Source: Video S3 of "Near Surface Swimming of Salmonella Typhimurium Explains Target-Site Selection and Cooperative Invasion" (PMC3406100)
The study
The authors use time-lapse microscopy of Salmonella Typhimurium on cultured cells and on bare glass, together with infection assays and computer simulation, to ask how this flagellated bacterium comes to infect particular sites.

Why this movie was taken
It is a simplified, cell-free test with an artificial obstacle. Gelatine-coated glass beads (500 µm diameter) were placed in a glass-bottom dish filled with HBSS buffer, and wild-type S. Typhimurium (SL1344) was added. The bacteria express mCherry constitutively, shown here in grey on black, so the bright objects are bacteria. There are no host cells. Single panel, spinning disc confocal fluorescence, 100× oil objective, 20 frames per second, 300 frames (15 s). The file holds 451 frames, about 299 of them distinct, so some are repeats. No clock, scale bar or label is printed. The bead is not fluorescently labelled, and its position in the frame is not marked.

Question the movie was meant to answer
How do the bacteria move in the glass-bottom dish, and does their behaviour differ between open glass and the neighbourhood of a bead?

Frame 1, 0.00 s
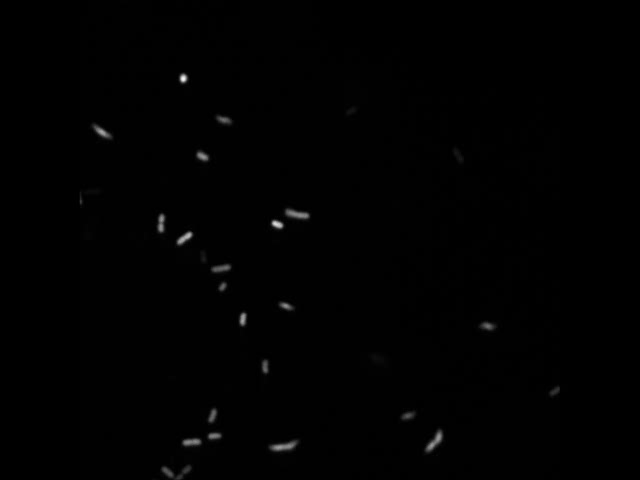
Wild-type Salmonella swim by rotating flagella distributed over the cell body; the filaments bundle to push a run, and switching of motor direction breaks the bundle into a tumble. In other studies, hydrodynamic and steric forces hold swimmers like these close to a solid surface, where counter-rotation of body and flagella tends to curve their paths. The bead adds a second surface without host cells or receptors, so this test asks whether physical obstruction alone can redirect or collect bacteria. A sphere this size meets the glass in a narrowing wedge, and a rod about 1 µm thick should be stopped roughly 20 µm from the contact point.

At the start, about two dozen mCherry-filled bacteria are sparsely distributed. Most lie flat as sharp rods near the glass, while faint, blurred ones are probably above the focal plane and one compact bright spot may be a cell standing on end. Several longer cells have a midcell constriction, so they are probably dividing. Many rods to the left form a loose arc bordering a region without bacteria, perhaps the wedge under the bead, though the unlabelled bead leaves this unproven. A single frame cannot separate swimmers from attached cells; the flagella are unlabelled, so only displacement will tell.

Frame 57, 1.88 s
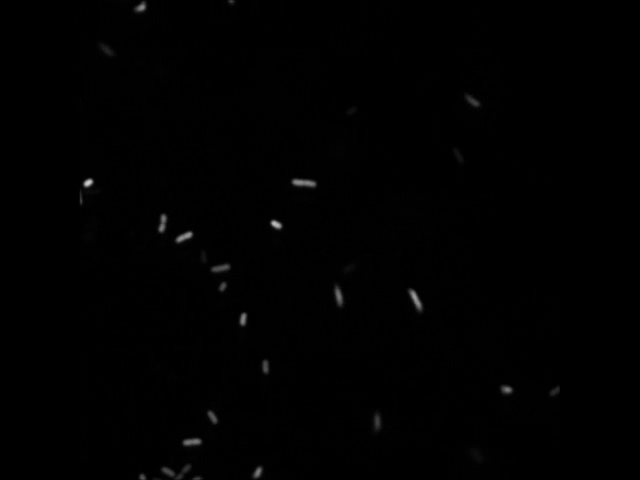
The bacteria now separate into swimmers and held cells, with most of the held cells along the arc. While free cells travel several to perhaps fifteen body lengths per second, almost every arc cell keeps its place, though some pivot, including one near the lower end that swings around a nearly fixed point. That suggests partial trapping or tethering rather than loss of motor power.

Two swimmers approach the arc from the open side; one slows, then both turn and run along its upper flank without entering the empty region. This strengthens the case for a physical boundary there, probably the narrowing wedge under the bead, although a chance tumble could also turn a cell. Retention is not always permanent: a short rod at the lower arc leaves after about 0.9 s. A few held rods also lie away from the arc, so glass adhesion contributes.

The compact bright cell was not fixed on end: it swims away, then halts beyond the upper arc.

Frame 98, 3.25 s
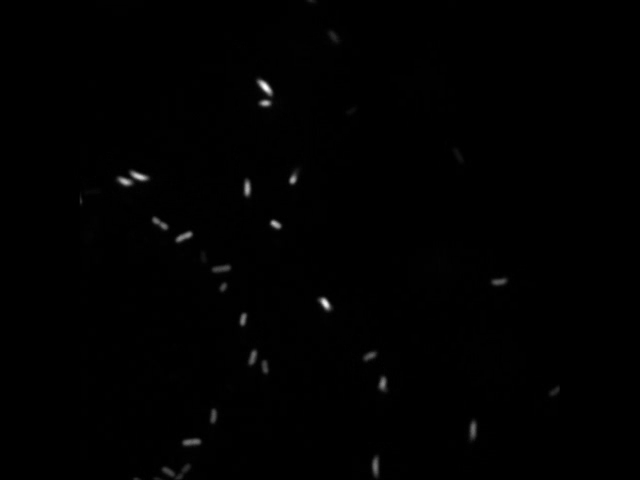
Physical blockage now looks the best explanation for the turning at the arc. A swimmer that brightens as it enters the focal plane, probably descending toward the glass, comes straight in from the open side at about nine body lengths per second, slows sharply within a body length or two of the held cells and almost stops beside one for about 0.3 s. It pivots there, then slides off along the arc past this stationary neighbour. Its flagella evidently still drive it; the surface probably cancels the inward part of its thrust and leaves the part along the boundary. Another swimmer bends likewise onto the upper flank, and again none enters the empty region.

Stopping is also reversible at the upper arc: the compact bright cell's resting place is empty by the end.

Most arc cells stay put, while the constricted one keeps changing angle about its spot. In open glass, one long rod keeps one end fixed while the other swings and fades out of focus, as expected of a cell tethered by a pole or flagellum, so trapping and adhesion coexist here.

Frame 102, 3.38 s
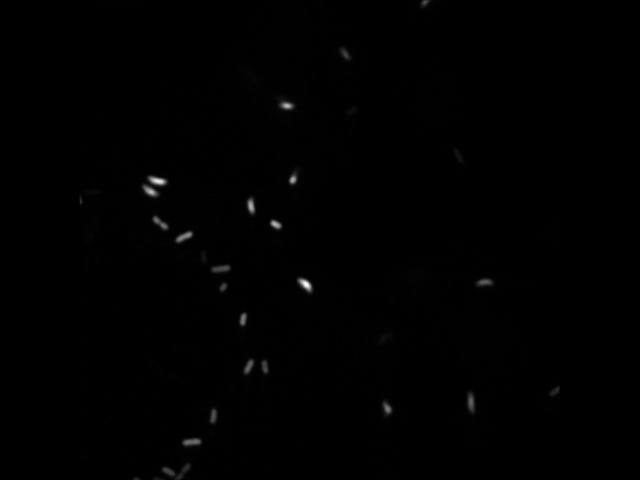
The arc keeps holding most of its cells while the swimmers around it stay fully powered, so the difference is probably local contact rather than metabolism. Two bacteria run nearly parallel along the upper flank, just outside the stationary constricted rod, and the trailing one draws alongside. Each covers about a body length or more. This fits guidance by a boundary, though a chance shared heading is possible.

On the flank below, the bacterium that had stopped and turned at the arc now slides past a second held rod along the boundary, at about four body lengths per second, roughly half the speed of most free swimmers. It probably still pushes against drag from one or both surfaces, so holding there is not all-or-none.

Away from the arc, a rod rotates sharply and fades within about 0.1 s, probably a reorientation carrying it off the glass. Two swimmers also meet: the longer fades from focus while the shorter continues without slowing, perhaps because the longer passes above it. Encounters between cells therefore need not cause arrest.

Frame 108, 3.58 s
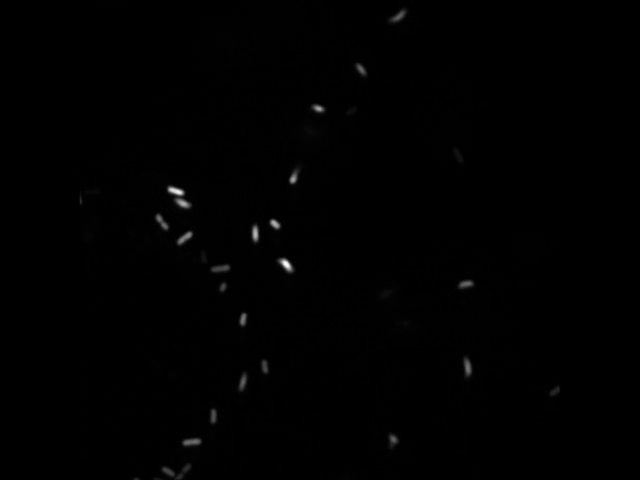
The swimmers near the arc keep passing held cells under full flagellar power. The pair on the upper flank continues side by side past the constricted rod, and the cell nearer the arc pulls ahead, covering almost two body lengths against little more than one for its companion. Lying closer to the presumed boundary therefore did not slow it, and holding probably needs closer contact, though the bead surface is invisible. The slower cell's body swings back and forth as it advances, probably wobble from an off-axis flagellar bundle, seen at irregular phases because the camera samples it coarsely.

On the lower flank, the sliding rod leaves its stationary neighbour and advances about a body length, still slower than most free swimmers, so drag or partial obstruction remains likely.

The brightest swimmer heads toward the upper flank from the open side but has not reached it. Most other arc cells hold position, and no swimmer enters the empty region.

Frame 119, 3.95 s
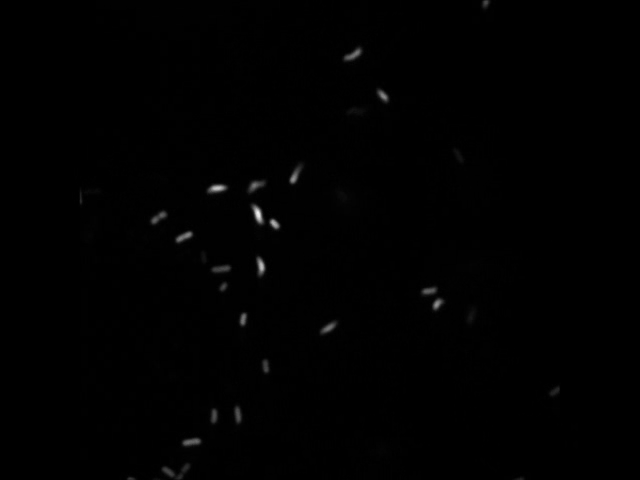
The boundary proves to be an incomplete guide: the paired swimmers now leave the upper flank instead of following it around. They continue into open glass, the former inner cell covering about four body lengths against just over two for its companion, and dimming as it probably tilts or lifts off the glass. Their earlier side-by-side run is therefore weaker evidence for boundary guidance than I suggested.

The brightest swimmer also does not reach the arc. It passes an oncoming cell and slips beside a stationary short rod, bending away as both swimmers keep going, so close passage alone does not arrest cells.

On the lower flank, the sliding rod veers outward about a body length from a held cell, perhaps escaping drag. Most arc cells stay put, but the constricted rod pivots roughly 90°, mostly within 0.1 s, so it is either still powered or knocked by flow from passing swimmers. No swimmer enters the empty region.

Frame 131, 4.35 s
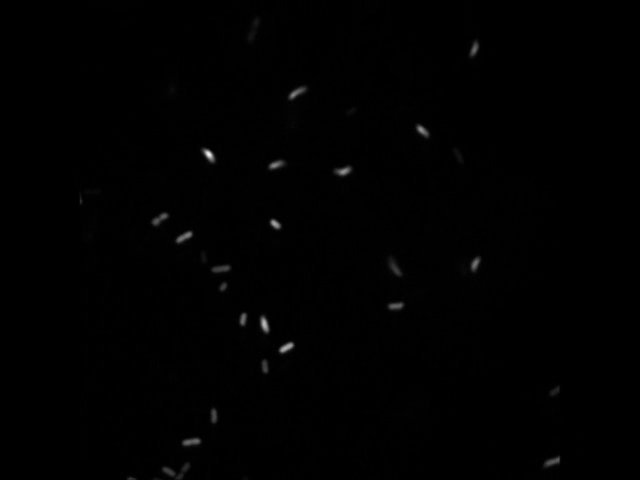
The presumed wedge gains a newly arrested swimmer. A rod arriving from open glass keeps near-constant speed, then stops within roughly 0.1 s beside the held rods of the lower flank and stays put, barely drifting back, to the end. Its image sharpens as it approaches, so it probably settled close to the glass; steric jamming beneath the bead and adhesion to the glass could both explain the stop, and the hold is still too brief to call stable.

Capture remains selective. Another bright swimmer runs about three body lengths along this flank, passing within about a body length of a held short rod without slowing.

The formerly sliding rod roughly doubles its speed as it leaves the arc and swims out of view, supporting drag or obstruction, rather than weak motors, as the reason it was slow. Above the arc, two swimmers almost touch, then separate still swimming, so a collision need not arrest them. No swimmer enters the empty region.

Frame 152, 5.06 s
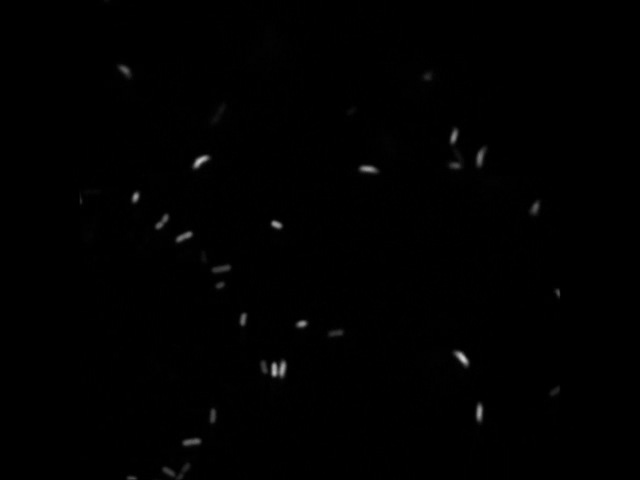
The presumed wedge is now building a small cluster. The swimmer running along the lower flank, which I had cited as escaping capture, slows from roughly eight body lengths per second to almost nothing over about 0.2 s and halts beside a held rod. The newly arrested rod swings back and forth, then slides about a body length and settles alongside, leaving three bacteria nearly parallel. So its first stop was not a firm lock; its flagella, or flow from its arriving neighbour, can still move it.

Because a large sphere's gap widens by only a fraction of a micrometre per body length, a shallow band could hold all three; contact with neighbours or adhesion to the glass may help. These holds remain brief.

More swimmers approach from the open side, including two heading for the lower flank, one sharpening as it probably nears the glass. The constricted rod pivots early on, then rests. No swimmer clearly crosses into the empty region.

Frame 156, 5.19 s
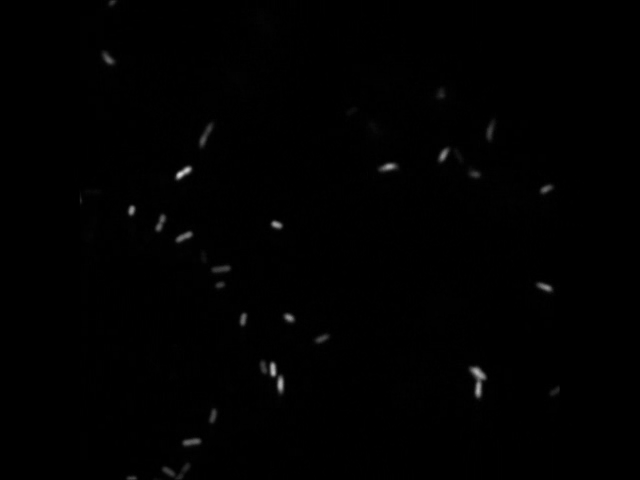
The cluster on the lower flank is already loosening, so part of what I called a build-up was only a pause. Its outermost rod slides end-on about one body length past its two neighbours, at a fairly steady six or seven body lengths per second, in the range of nearby swimmers. It moves along the presumed boundary rather than straight away from it, as expected if its flagella kept pushing and the bead blocked only the inward part of the thrust. The two inner rods barely shift, so cells deeper in the wedge may be held more firmly, although adhesion to the glass would look the same.

More bacteria are arriving: two rocking swimmers near the lower flank, while a compact cell and the brightest swimmer converge on the upper flank, and a longer rod behind them sharpens, probably descending toward the glass. None has yet stopped. In open glass, two swimmers meet and their images touch; the outcome is still unknown.

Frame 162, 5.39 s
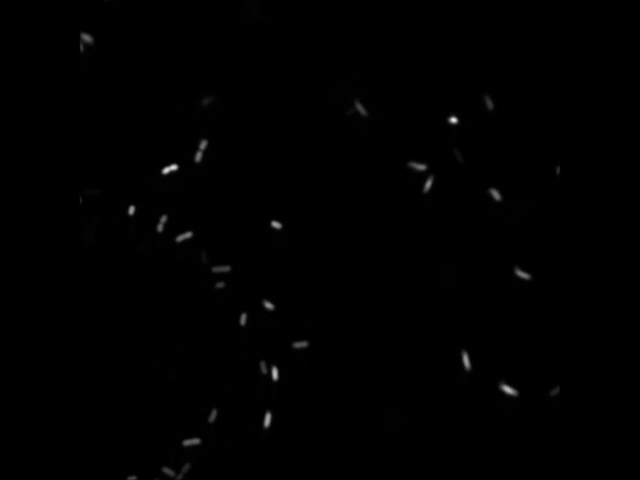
The upper flank now takes up one arriving swimmer and slows two more. The compact cell comes to rest at the arc's upper end, in line with the held cells, and keeps still for the rest of this interval, so it reached the presumed wedge itself. The brightest cell approaches, swings through an angle and comes almost to rest within about 0.15 s, and the long constricted rod behind it decelerates to a crawl. These two stay a few body lengths outside the held cells, so direct jamming is unlikely; drag in a shallow gap, glass adhesion or a pause after a tumble are all possible.

On the lower flank, the escaping rod keeps swimming for about two more body lengths, and its path bends toward the arc's lower end. This fits boundary guidance, though near-surface curvature could do the same. One inner neighbour slips slightly late on, while the innermost stays put. Two more swimmers close in on this flank without stopping.

In open glass, the touching pair separates and both cells speed up, so contact may have hindered them briefly but did not arrest them. No swimmer enters the empty region.

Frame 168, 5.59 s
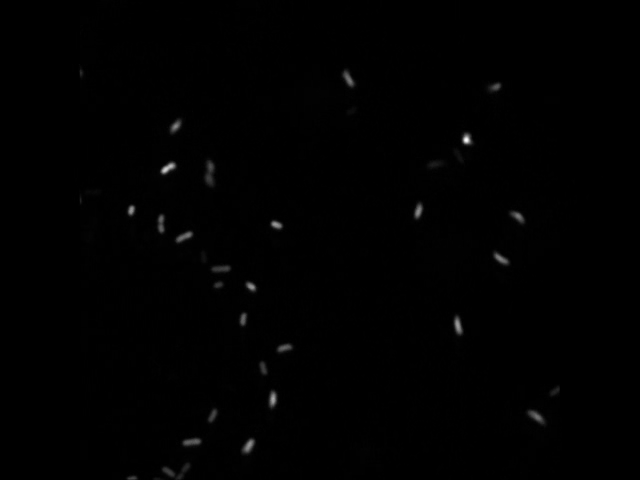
The cluster on the lower flank breaks up further while its cells stay motile: a second rod leaves, following the first. It leaves its innermost neighbour in place and slides end-on for about one and a half body lengths, taking nearly the same track. The earlier escapee swims on for two more and swings its heading around toward the arc's lower end. Two successive cells on one curve strengthen the case for boundary guidance over chance turning. Only one of the three rods stays held, so depth in the presumed wedge or adhesion may decide who remains.

On the upper flank, the brightest cell stays arrested and the compact cell keeps its place in the arc, but the constricted rod's crawl was only a pause. It speeds up and travels nearly its own length inward, toward the held cells, blurring on the way as it probably lifts or tilts off the glass. A faint swimmer sharpens as it nears the same flank, probably descending, but has not yet stopped.

Two more swimmers approach below, and none enters the empty region.

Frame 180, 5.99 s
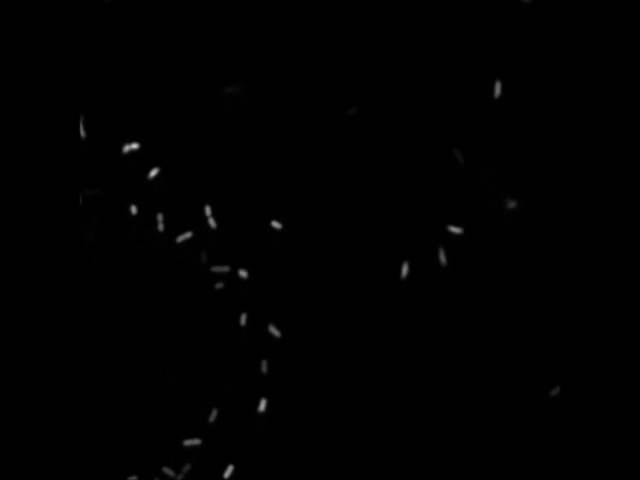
Arrest along the arc proves to be a graded, repeatable state that motile cells move in and out of. Both rods that left the lower cluster stop again by about 5.8 s: the second slides less than a body length more and rests on the presumed boundary, while the first swims a body length or two further, slows over about 0.15 s and halts near the arc's lower end, a few body lengths outside the held cells. A short swimmer slows beside held cells midway along the arc and ends up pivoting in place, while a rod below it turns and creeps along the flank.

On the upper flank, the brightest cell's arrest was only a pause: it rocks, then swims outward as the descending swimmer closely passes it and continues toward the arc. The constricted rod returns to focus, then slows near held cells and kinks at the constriction, probably a flexible division site.

In open glass, several rods keep swimming; one foreshortens and vanishes within about 0.2 s, probably tilting upward off the glass. No swimmer clearly enters the empty region.

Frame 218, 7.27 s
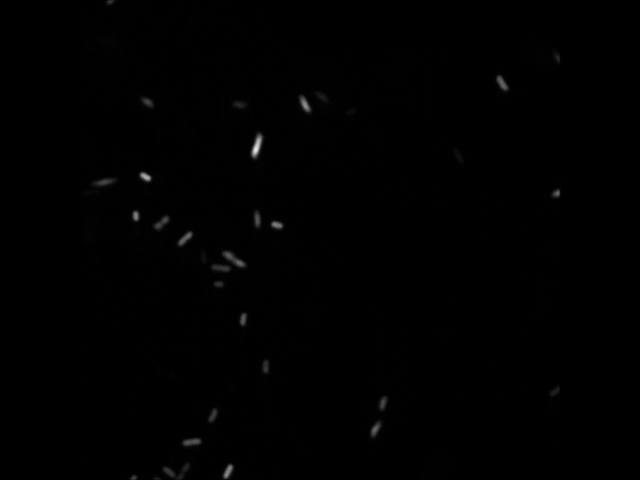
The boundary now releases three bacteria and takes up two, so cells keep exchanging between swimming and slowed states. The second rod from the lower cluster, at rest since about 5.8 s, starts again by about 6.1 s and swims out of view at well over ten body lengths per second. The rod creeping along the lower flank advances at a nearly constant crawl, then roughly doubles its speed as it passes the arc's bulge and heads into open glass. This again suggests drag near the bead rather than weak motors. The short cell pivoting midway also was not fixed: it slides off, then accelerates along the outside of the upper flank. The first escapee stays where it stopped.

The long constricted rod drifts inward, flexing at its constriction, until one end meets a held rod's side. It stays there for about 0.4 s, then swings to lie obliquely beside it, as if a still-driven or flow-pushed cell were rotating around the contact. The descending swimmer stops at the upper arc and stays for about a second, turning only near the end. The constricted cell held beside it also pivots then, perhaps through passing flow. Deeper cells barely move, and no swimmer enters the empty region.

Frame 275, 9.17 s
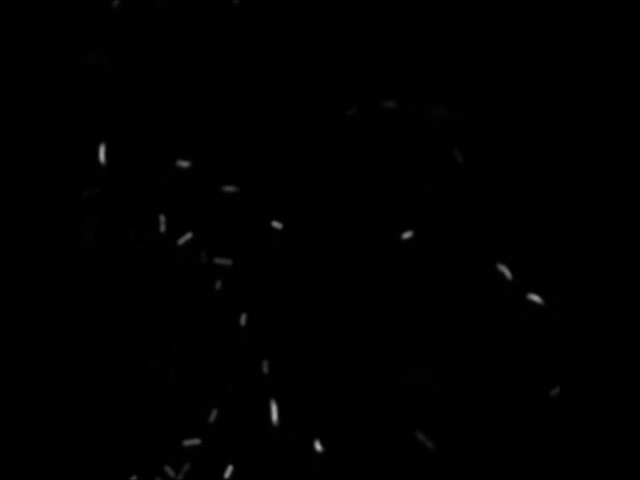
Boundary guidance gets its clearest test so far. The brightest swimmer heads straight for the arc, turns within about a body length of the held rods, then follows the lower flank for some six of its own lengths past two stationary neighbours. It drops to about half its approach speed at the turn and again on coming almost alongside the second, recovering each time. The surface probably blocks its inward thrust and briefly adds drag, without trapping it. A rod in open glass runs nearly straight and steadily throughout, so the deflection is probably local.

Release outweighs capture this time. The long constricted rod swims off into open glass at about five body lengths per second, so contact with its neighbour never anchored it. The held rod it had touched turns about 15° and shifts nearly half a body length toward the vacated space, so even this resident is not firmly fixed. Two short cells leave the upper arc: one early, the other late, after edging against the held constricted cell, which pivots gradually as if pushed. Other deep cells stay put, apart from one short rod rotating in place. No new cell is held, and the empty region remains unentered.

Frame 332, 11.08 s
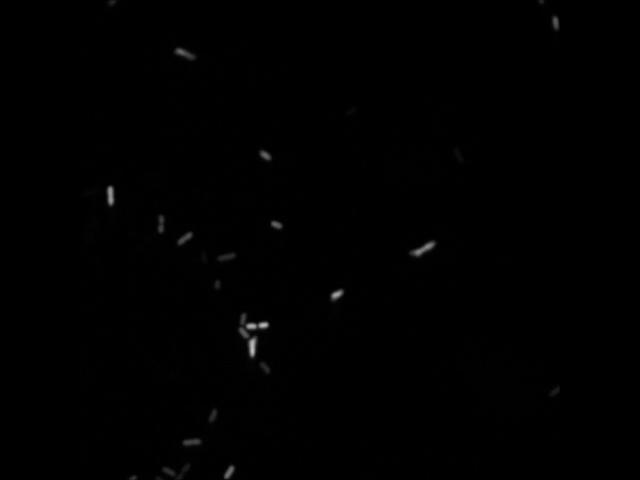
The presumed wedge now gathers arriving swimmers from two directions. A deeply constricted cell, probably close to finishing division, comes into focus as it nears the glass and swims straight in. It slows over about 0.6 s until its leading end meets a held rod midway along the arc, then stays there for the last 0.6 s, turning only slightly. Two more bacteria come along the lower flank and slow as they reach this spot, leaving four cells packed together. Obstruction beneath the bead probably stops the first, and the stopped cells may then block followers; the last arrivals are too recent to call held.

One of them passes on the inner side of a held rod, so the held cells do not mark a sharp limit, as I had implied. That rod pivots, perhaps nudged by flow.

Capture remains selective: a short swimmer approaches the same place, slows, turns and accelerates back into open glass. On the upper flank, a long rod now rocks nearly in place.

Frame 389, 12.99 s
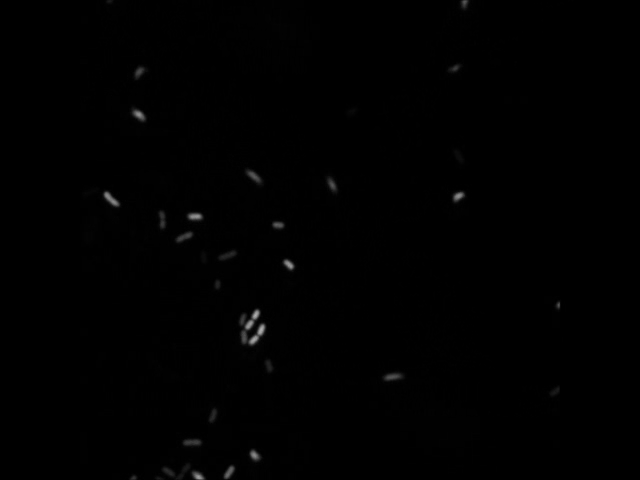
The cluster midway along the arc swaps one cell for another, so it persists while its members change. One bright late arrival leaves within 0.3 s and reappears in open glass, so its stop was only a pause. The deeply constricted cell stays throughout, now held for about 2.5 s, and its outer end swings gradually upward.

A second long, constricted cell swims in from open glass, dims as it probably lifts briefly off the glass, then sharpens and stops alongside the first by about 12.4 s. Both dividing cells then turn to lie nearly parallel and remain packed, probably still pushing against the wedge and each other. Neighbour contact may help hold the newcomer, but adhesion is not excluded.

Selectivity continues: a short swimmer heading for this cluster turns away about two body lengths short, swims on outside the flank, and then halts abruptly by about 12.7 s, a few body lengths from any held cell. Neither contact with neighbours nor jamming in the wedge would easily explain that stop, so brief adhesion or a motor pause is more likely. Another passes a stationary cell and reaches the upper arc, where the held constricted cell pivots and then swings back, showing a loose hold. The empty region stays unentered.

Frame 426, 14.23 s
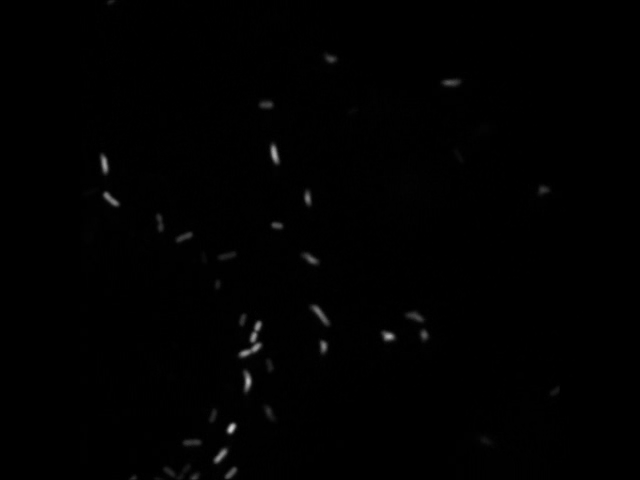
The cluster midway along the arc keeps turning over, and its cells now rearrange after a departure. A dimmer rod on its inner side begins slipping down the flank by about 13.8 s, then pulls clear within 0.2 s and probably heads out toward open glass, so even an inner position did not fix it. The two dividing cells remain but slide less than a body length along the boundary. The lower one bends sharply at its constriction and swings one end into the vacated space, which fits cells still pushing against the wedge and one another.

The lower flank carries traffic both ways: two bright rods linger by a held rod, then move toward the cluster, while a longer rod travels oppositely. Near-surface curvature of one handedness would not easily explain this, so it favours boundary guidance.

In open glass, two swimmers pass close to an isolated stationary cell without dislodging it, consistent with adhesion. The constricted upper-arc cell still pivots, and the empty region remains unentered.

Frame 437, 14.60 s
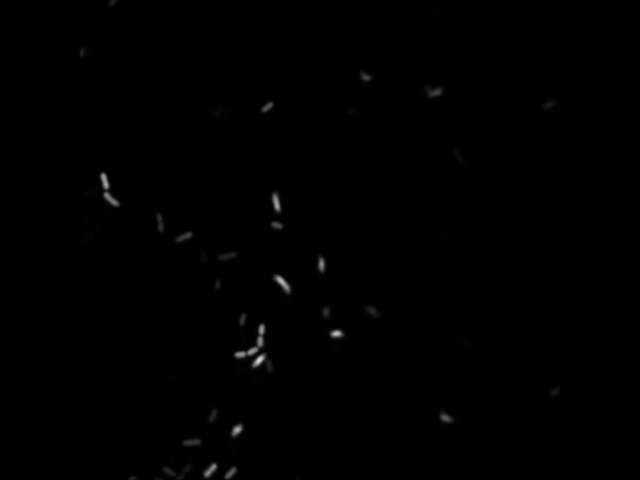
The presumed wedge stops two more motile cells, each on reaching a bacterium already held there. A bright rod coming up the lower flank meets the lower dividing cell in the midway cluster by about 14.3 s and stays against it for some 0.15 s. It then swings from one oblique angle to the other without leaving, so its flagella probably still push while the contact blocks forward movement. As it docks, the lower dividing cell shifts slightly inward and the upper one rotates a little, perhaps jostled by the newcomer.

On the upper flank, a second rod slows over about 0.15 s and stops almost end to end with a held rod, which barely moves. This strengthens the idea that held cells can obstruct followers, though the narrowing gap could stop both, and each hold is still brief.

Meanwhile, a long rod swims toward the arc at roughly six body lengths per second, while another swimmer heads away and dims, probably leaving the glass. The empty region remains unentered.

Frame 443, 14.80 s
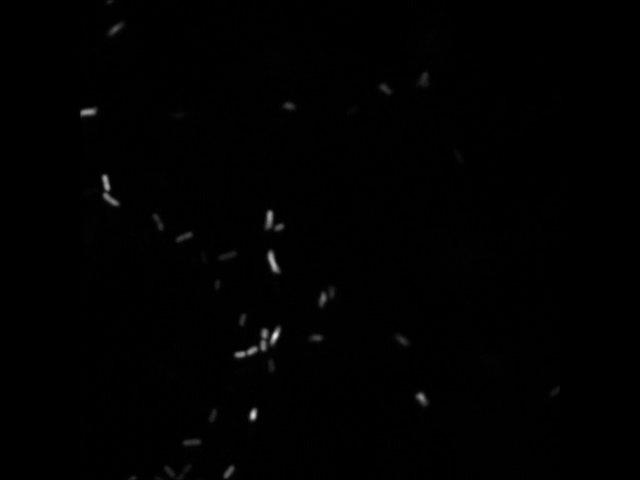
The bacterium that docked on the midway cluster was only paused, so its contact with the lower dividing cell redirected it rather than trapped it. It slides and turns around the outside of the packed cells for nearly two body lengths, slowing by more than half as it draws alongside the upper dividing cell. Its flagella probably kept pushing while the contact blocked only part of the thrust. The upper dividing cell shifts slightly along its axis as it passes, so that cell is only loosely held. The end-to-end pair on the upper flank stays together.

Outside the arc, a swimmer reaches a short, nearly stationary cell, which pivots, perhaps from flow or contact. Two oppositely directed swimmers meet side by side; both slow in the last 0.05 s and the fainter hardly advances, too briefly to call arrest. The brightest cell heads toward the cluster while dimming, probably rising off the glass. The empty region remains unentered.

